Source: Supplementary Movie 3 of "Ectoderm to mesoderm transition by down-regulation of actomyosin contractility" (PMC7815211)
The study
The authors compare ectoderm and mesoderm cells from early Xenopus gastrulae, as single cells and as tissues, and test how Rho/Rock-dependent actomyosin contractility relates to their shape, adhesion and movement.

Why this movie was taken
To follow a single dissociated ectoderm cell, plated on fibronectin-coated glass, during acute treatment with the Rock inhibitor Y27632 (50 µM). Red is Vinculin-Cherry, which marks vinculin-rich matrix adhesions; green is membrane-targeted YFP, which outlines the cell. Live spinning disc confocal, 60× objective, one merged panel; the focal plane is not stated for this movie. The first frame is a title card. The caption gives one frame every 4.5 min for 45 min; the printed clock reads 00:42:30 in the last frame. In the related figure the inhibitor is added at time 0; whether this clock uses the same zero is not stated. Scale bar 10 µm.

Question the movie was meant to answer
Do the cell's outline, surface, vinculin distribution and position change during Rock inhibition, and if so how and when?

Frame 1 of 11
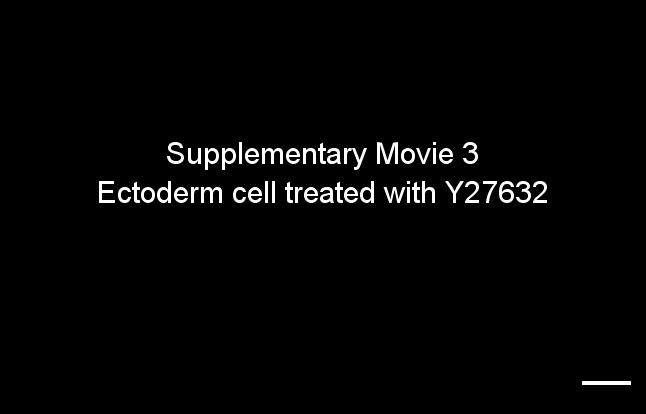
The system is a single ectoderm cell from an early Xenopus gastrula, separated from its neighbours and resting on fibronectin. Integrins in its membrane can bind that fibronectin and, through talin and vinculin, couple it to cortical actin. Rho activates Rock, which raises myosin II activity by phosphorylating its light chain and inhibiting the phosphatase that reverses this. The resulting cortical tension tends to round a cell and can drive blebs, where pressure pushes membrane off the cortex. In many cultured cells the same tension also strengthens matrix adhesions, because pulling on talin exposes vinculin-binding sites, so Rock inhibition often shrinks large focal adhesions while freeing Rac- and Arp2/3-driven protrusion.

The experiment therefore sets two expectations against each other: with Y27632 lowering contractility, the cell could lose its adhesions, or, if tension is what keeps it from spreading, it could flatten, build new vinculin-rich contacts and perhaps move. Membrane YFP will report outline and surface, and Vinculin-Cherry where vinculin gathers, although a soluble cytoplasmic pool will contribute too.

The cell's present state is unknown, since this frame is only a title card naming the cell type and drug; its starting shape and adhesions must be read from the next frame.

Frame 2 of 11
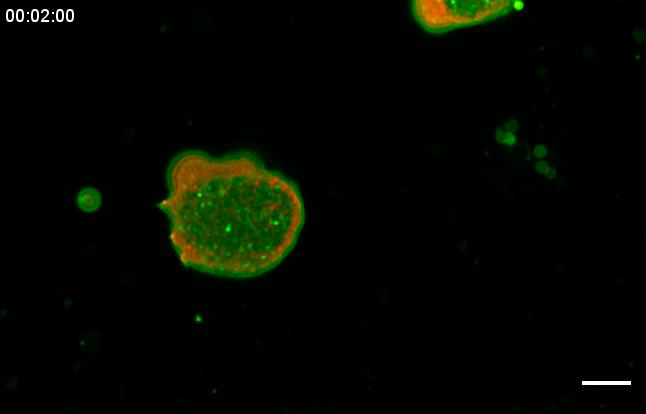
The ectoderm cell begins as a compact, rounded body about 31 by 27 µm including its lobes, the form expected if cortical tension still outweighs its tendency to spread on fibronectin. Two blunt, smooth lobes bulge from one side. They are filled evenly with Vinculin-Cherry and lack the granular texture of the cell body, which suggests cytoplasm that excludes yolk platelets and vesicles. They are probably blebs, driven by pressure, because an untreated ectoderm cell filmed in the same study raises and withdraws similar smooth, yolk-free lobes; a single time point cannot exclude early protrusions released by the inhibitor.

Vinculin also forms a band around the rest of the periphery, but no clear array of discrete plaques is visible beneath the body. Much of this signal is therefore probably soluble or cortical vinculin in yolk-poor cytoplasm. The small pointed tips on the adjoining flank, some vinculin-rich, may be local attachments or retraction remnants. At 2 min on the clock, this is a reference state, though not necessarily an untreated one.

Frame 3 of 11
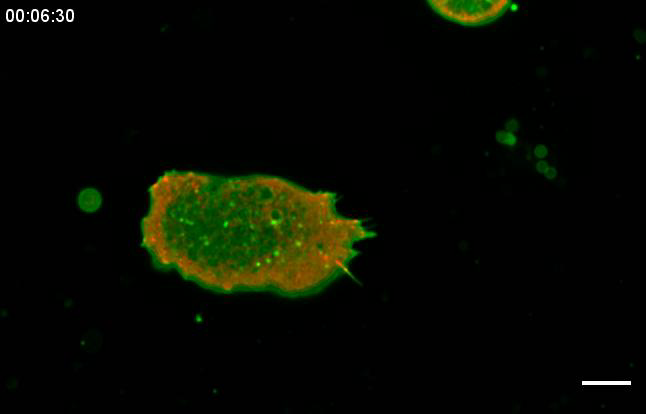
The ectoderm cell has begun to spread and polarize, as expected if falling cortical tension lets protrusion and adhesion win over rounding. In 4.5 min it lengthened from about 31 to 46 µm while keeping nearly the same width, so its footprint grew by about half. It has probably flattened, although a focal shift toward the glass could add to this.

Most of the extension is a broad, yolk-poor, vinculin-filled sheet that reaches up to 13 µm beyond the old margin, well away from the earlier lobes. Those lobes are gone and their flank has drawn in by about 5 µm, so they did not become this front, which makes transient blebs more likely for them. The sheet ends in pointed tips with concave edges between them, and one thin spike has vinculin concentrated at its base. These could be filopodia or fibres left as the margin pulls back between attachments.

Small vinculin spots now mark corners at both ends, probably young matrix contacts. Diffuse vinculin in the sheet still looks largely cytoplasmic, so strong adhesion assembly is not yet shown.

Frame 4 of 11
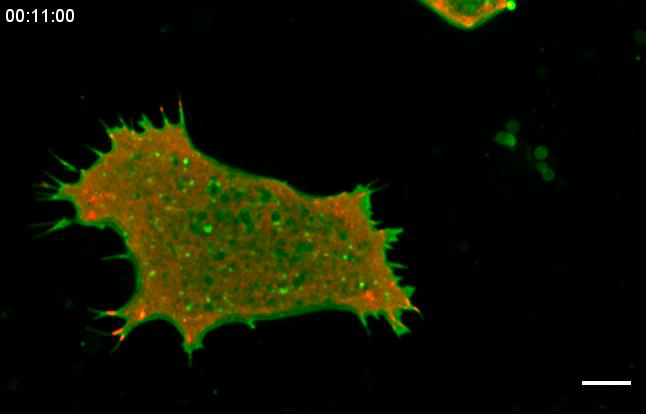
The ectoderm cell is now spreading in several directions, roughly doubling its footprint in 4.5 min. Three corners lead: the two at the end behind the earlier sheet, where the margin moved out by up to 18 µm, and one corner of the sheet itself, about 14 µm. The rest of the sheet's edge gained only a few micrometres and one flank hardly moved, so spreading is no longer led by a single front.

The cell has probably flattened: vinculin now extends through the former yolk-rich centre, leaving only round gaps where yolk platelets or vesicles exclude it. Many thin, filopodium-like spikes have appeared, mainly at the projecting corners. The neighbour at the field edge changes shape too, but too little of it is visible to tell spreading from ordinary lobe activity.

Vinculin now forms brighter, elongated patches at several corners and spike bases, the best evidence yet for matrix adhesion assembly, so strong Rock activity seems not to be required. The smooth concave margins between these corners suggest anchored points with edges drawn inward by membrane tension or residual contractility.

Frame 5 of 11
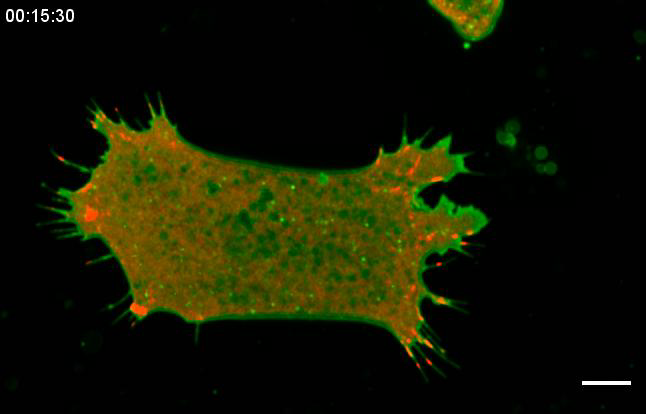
The ectoderm cell is turning from spreading all round to protruding mainly at one end. That end advances nearly 20 µm in 4.5 min as two lobes separated by a deep cleft. Their ragged rims carry membrane YFP but little vinculin, as expected of thin lamellipodia, probably pushed by Arp2/3-driven actin.

Behind these rims, vinculin now forms discrete, elongated plaques, several lying near the former margin. Young contacts probably formed there and stayed fixed as the membrane moved past. Vinculin also concentrates along spikes, suggesting that these contact the matrix. The opposite end is largely anchored: two large patches there have kept their positions and brightened, so adhesions are maturing despite the inhibitor; residual myosin or actin flow could supply the tension. Where projections had reached beyond or beside one of these patches, the membrane has drawn back about 6 µm, so the margin now rests at the patch.

Between the two ends, the long sides remain smooth and almost free of spikes. The neighbour pushes its blunt visible tip a few micrometres farther out, with none of these spikes, so it does not show whether the response is shared.

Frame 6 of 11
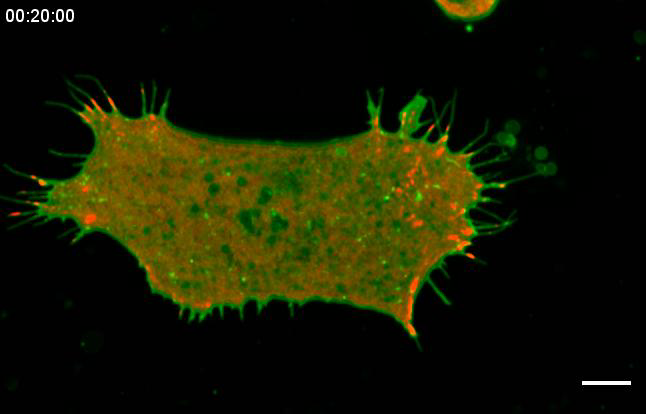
The ectoderm cell's spreading has slowed, to about a tenth more footprint in this interval against a third in the last, and it is now remodelling its contacts. The two advancing lobes have become one convex margin because the cleft between them filled in, while their tips did not move farther out. Most of their ragged lamellipodial rim has given way to thin, filopodium-like spikes, with one vinculin-poor flap remaining.

Several vinculin plaques in one former lobe stayed near their old positions and now lie well inside the margin, supporting fixed matrix contacts. New or brighter plaques line the new edge. At the corner next to it, scattered plaques have been replaced by a continuous vinculin band along a concave edge, probably a site still under load.

The opposite end changes both ways. One of its two bright patches has vanished and that corner has pulled in about 6 µm, so adhesions there also disassemble. Beside the surviving patch, the membrane pushes out about 6 µm as a pointed extension with vinculin-bearing spikes, so this end is not yet a passive rear. The two long sides shifted the same way, one outward and one inward, a sideways drift rather than travel along the axis.

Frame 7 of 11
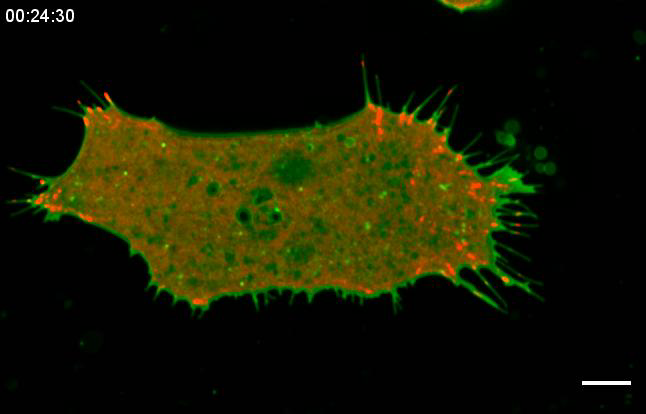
The ectoderm cell is exchanging contacts at both ends. At its broad end, the corner carrying the continuous vinculin band has pulled in about 8 µm and the band is gone. This fits my view that it was under load, though disassembly could have come before release.

The rest of that end has advanced roughly 4–5 µm, partly by filling in between spikes. Vinculin plaques now sit just inside the margin where spike bases and the earlier flap stood, so spike contacts probably serve as footholds for the membrane that follows. A new vinculin-poor flap and long spikes reach onto previously uncovered glass, so these are protrusions rather than retraction fibres.

Farther inside, most older plaques have faded, so matrix adhesions turn over under the inhibitor. The opposite end keeps its outline but not its contacts: its last large patch has gone, and a cluster of small, elongated plaques now fills the pointed extension where vinculin-bearing spikes had been. Protrusion there was therefore also followed by adhesion. The long sides keep drifting the same way, so there is remodelling but little net travel along the axis.

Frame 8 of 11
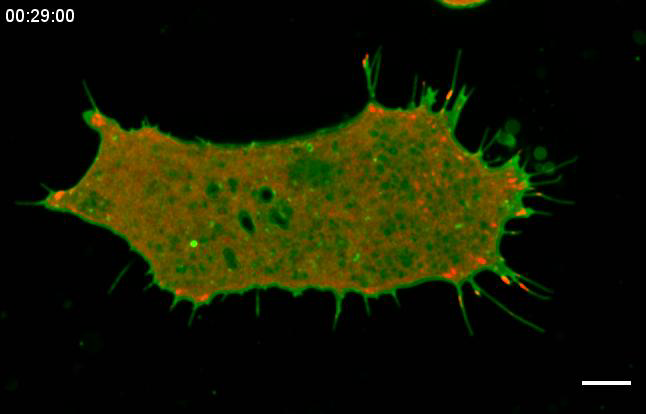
The ectoderm cell is starting to yield at its narrow end while its broad end holds and gains slightly, the first sign of possible net travel along its axis. At the narrow end, clusters of small Vinculin-Cherry plaques have been reduced to about one compact patch at each of the two corners. The edge between them has pulled in about 3–4 µm, leaving both corners drawn out as narrow tethers. Some plaques probably disassembled, putting more load on the survivors, though merging is also possible. The pull could come from membrane tension or from myosin activity that escapes the inhibitor.

At the broad end, the margin moves out by only 1–2 µm along the axis, but vinculin plaques now occupy the base of the former vinculin-poor flap, supporting the sequence of protrusion first, adhesion afterwards. Vinculin also sits along spikes ahead of the margin, probably at new footholds. Inside the cell, a broad vinculin-poor zone has moved about 4–5 µm toward this end, so some contents are already shifting.

The sideways drift has stopped: the long side that had been moving outward drew back about 2 µm, while the opposite side, which had been moving inward, nearly halted and extended longer spikes. The footprint shrank slightly for the first time.

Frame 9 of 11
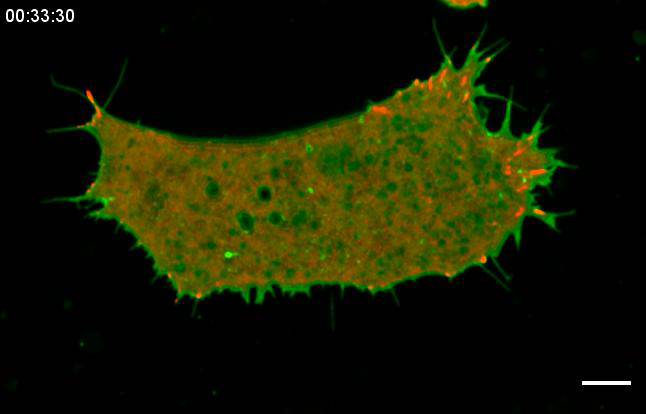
The ectoderm cell is now letting go at its narrow end while gripping new ground at its broad end, which strengthens the case for net travel. One narrow-end corner lost its compact vinculin patch and pulled in about 9 µm, leaving a thin, probable retraction fibre along its old path. The other corner holds, its vinculin drawn out along a spike, as if bearing more of the load.

At the broad end, a lobe has advanced roughly 10 µm into the area of earlier flaps and vinculin-bearing spikes, and the tip has gained about 5 µm. Both carry new plaques, mostly elongated along the direction of protrusion. This suggests that actin flow or residual myosin still pulls on them despite the inhibitor. The old corner plaque beside the new lobe stayed in place. The opposite corner of this end lost most of its spikes' vinculin and drew back about 6 µm, so protrusion is shifting around this end.

The centre of the footprint moved about 5 µm toward the broad end, and the broad vinculin-poor zone inside moved about as far, so at least part of the cell body is following. Several smaller gaps barely moved, which suggests that they are held near the glass rather than carried with the cytoplasm.

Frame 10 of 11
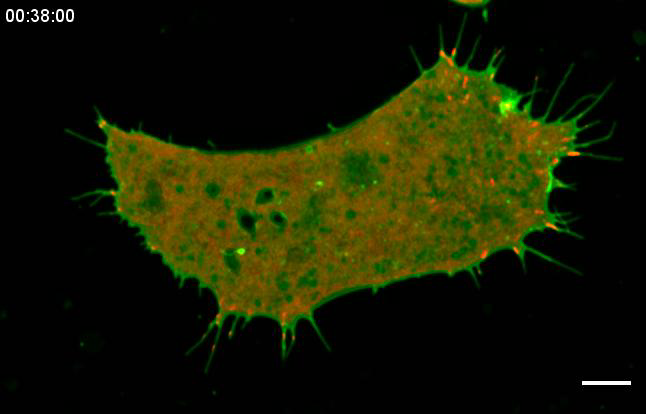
The ectoderm cell keeps shifting both ends in the same direction, and the centre of its footprint moves another 4–5 µm, so travel is being sustained. At the narrow end, the drawn-out vinculin streak has shrunk to a compact spot and both corners have pulled in, by about 4 and 6 µm, so the remaining contacts are yielding rather than strengthening. At the broad end, the membrane fills the cleft between lobe and tip, and the margin gains roughly 3–5 µm. A vinculin-poor, YFP-bright patch there is probably a ruffle or folded membrane.

Contacts are still being exchanged: the old corner plaque beside the lobe is gone, while vinculin marks the lobe's new corner and a spike base at the tip. The lower flank also makes a new bulge with vinculin-bearing spikes, while the flank facing it draws in about 3 µm, so protrusion is not confined to the front.

The broad vinculin-poor zone moved forward about 4 µm, yet several smaller gaps stayed fixed, elongated and darkened in both labels. Some may therefore be pockets in the underside rather than the yolk or vesicles I assumed.

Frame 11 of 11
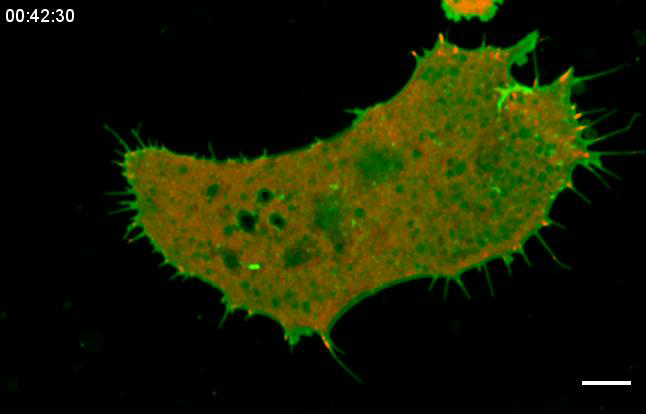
The ectoderm cell again shifts its whole outline toward its broad end by nearly 5 µm, strengthening the case for slow, crawling-like travel. The narrow end's last vinculin-rich corner lost its spot and pulled in about 7–8 µm, leaving a rounded rear with short spikes. At the broad end, the tip's margin filled out by several micrometres, and new plaques mark its rim while older inner ones faded. Vinculin now marks the bases of new projections along former spike paths, there and on the lower flank, again suggesting footholds. The YFP-bright patch is now a branched fold behind the remaining cleft, probably membrane gathered between two protrusions. The neighbour's visible edge has gained a ragged rim, weak support for a shared response.

Two broad vinculin-poor zones moved forward about 4 µm, whereas the small dark gaps stayed fixed, favouring underside pockets.

Overall, during Rock inhibition a compact cell became flat and polarized, with plaques that assemble and turn over, so high Rock activity seems unnecessary for adhesion. Total plaque area has nonetheless fallen to about half its peak at 20:00–24:30, while diffuse vinculin stayed steady. An untreated ectoderm cell in the same study kept blebbing and stayed compact over a similar time, which favours the drug as the cause, though one differently labelled cell is thin evidence.

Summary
An ectoderm cell's shape on fibronectin depends on cortical tension that rounds it, actin protrusions that spread it, and integrin contacts that anchor it. Rock normally raises myosin II activity and hence tension; Y27632 should lower it. At 2:00 the cell was compact, about 31 by 27 µm, with two smooth, probably bleb-like lobes. By 6:30 these were gone and the cell was spreading; by 11:00 it was broad, probably flat, and edged with filopodium-like spikes, with Vinculin-Cherry patches at several corners. At 15:30 one end had advanced nearly 20 µm as thin, vinculin-poor lobes, leaving plaques behind their rims. Its footprint grew fourfold by then and about fivefold by the end. From 20:00 to 33:30 both ends exchanged contacts: new plaques formed near fresh margins while older inner ones faded and some corners let go. Between 20:00 and 42:30 the broad end advanced about 20 µm, the narrow end withdrew about 18 µm as its large plaques disappeared, and the centre of the footprint moved about 19 µm. The cell therefore moved slowly toward its broad end, reaching about 1 µm per min from 29:00, without fully losing adhesion.

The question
Largely answered for this cell. All four features changed during Rock inhibition. The outline went from compact to spread and elongated, mostly between 2:00 and 15:30 (frames 2–5). The surface replaced smooth lobes with spikes and thin flaps by 11:00 (frames 2–4). Vinculin went from a diffuse or peripheral signal to discrete plaques, suggestive at 11:00 and clear from 15:30; total plaque area peaked at 20:00–24:30 and roughly halved by 42:30, while the diffuse signal stayed steady. Position changed last: an early sideways drift that ended by 29:00, then sustained displacement along the axis from 29:00 to 42:30 (frames 8–11). The movie alone cannot assign cause. An untreated ectoderm cell filmed in the same study (S1 Movie) kept forming smooth lobes, and its ventral footprint changed by no more than about half over 45 min, which favours an effect of the drug. That is one cell with different labels, and drug timing is uncertain, myosin is not reported and the focal plane is unstated.

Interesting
1. Several small dark gaps kept their positions from about 20:00 to 42:30, and from 24:30 some were dark in both labels, while both ends and a broad vinculin-poor zone inside the cell moved. They could be underside pockets, perhaps over material stuck to the glass, rather than yolk or vesicles. The untreated cell also has a dark, nearly stationary spot in its ventral plane, so they need not be a drug effect. Fixed position: fairly sure; identity: unsure. Test with z-stacks, interference reflection and an extracellular dye.

2. Vinculin often appeared along spikes before the margin filled in between them (24:30, 29:00, 42:30), even at the later rear (20:00 to 24:30). Spikes may place footholds for later lamellipodia; in fibroblasts, filopodial adhesions mature when the lamellipodium beside them advances and retracts in cycles (PMC4167701). Moderately sure of the order, less of the cause. Test with faster imaging near the glass, and by inhibiting formins or Arp2/3 separately.

3. Plaques elongated along the direction of protrusion, and the rear retracted, despite 50 µM Y27632. In U2OS cells, 10 µM already reduced adhesions to small spots after an hour, whereas elongated ones survived lower doses, and actin flow rather than high tension set their growth (PMC3726642). Residual myosin, activated perhaps by MLCK or MRCK, or actin flow and membrane tension could supply the force here. The later fall in plaque area might mark progressive loss of tension, or simply a change from spreading to crawling. The observation is firm, the source a guess. Test with phospho-myosin staining, traction force or talin tension sensors, and added blebbistatin.

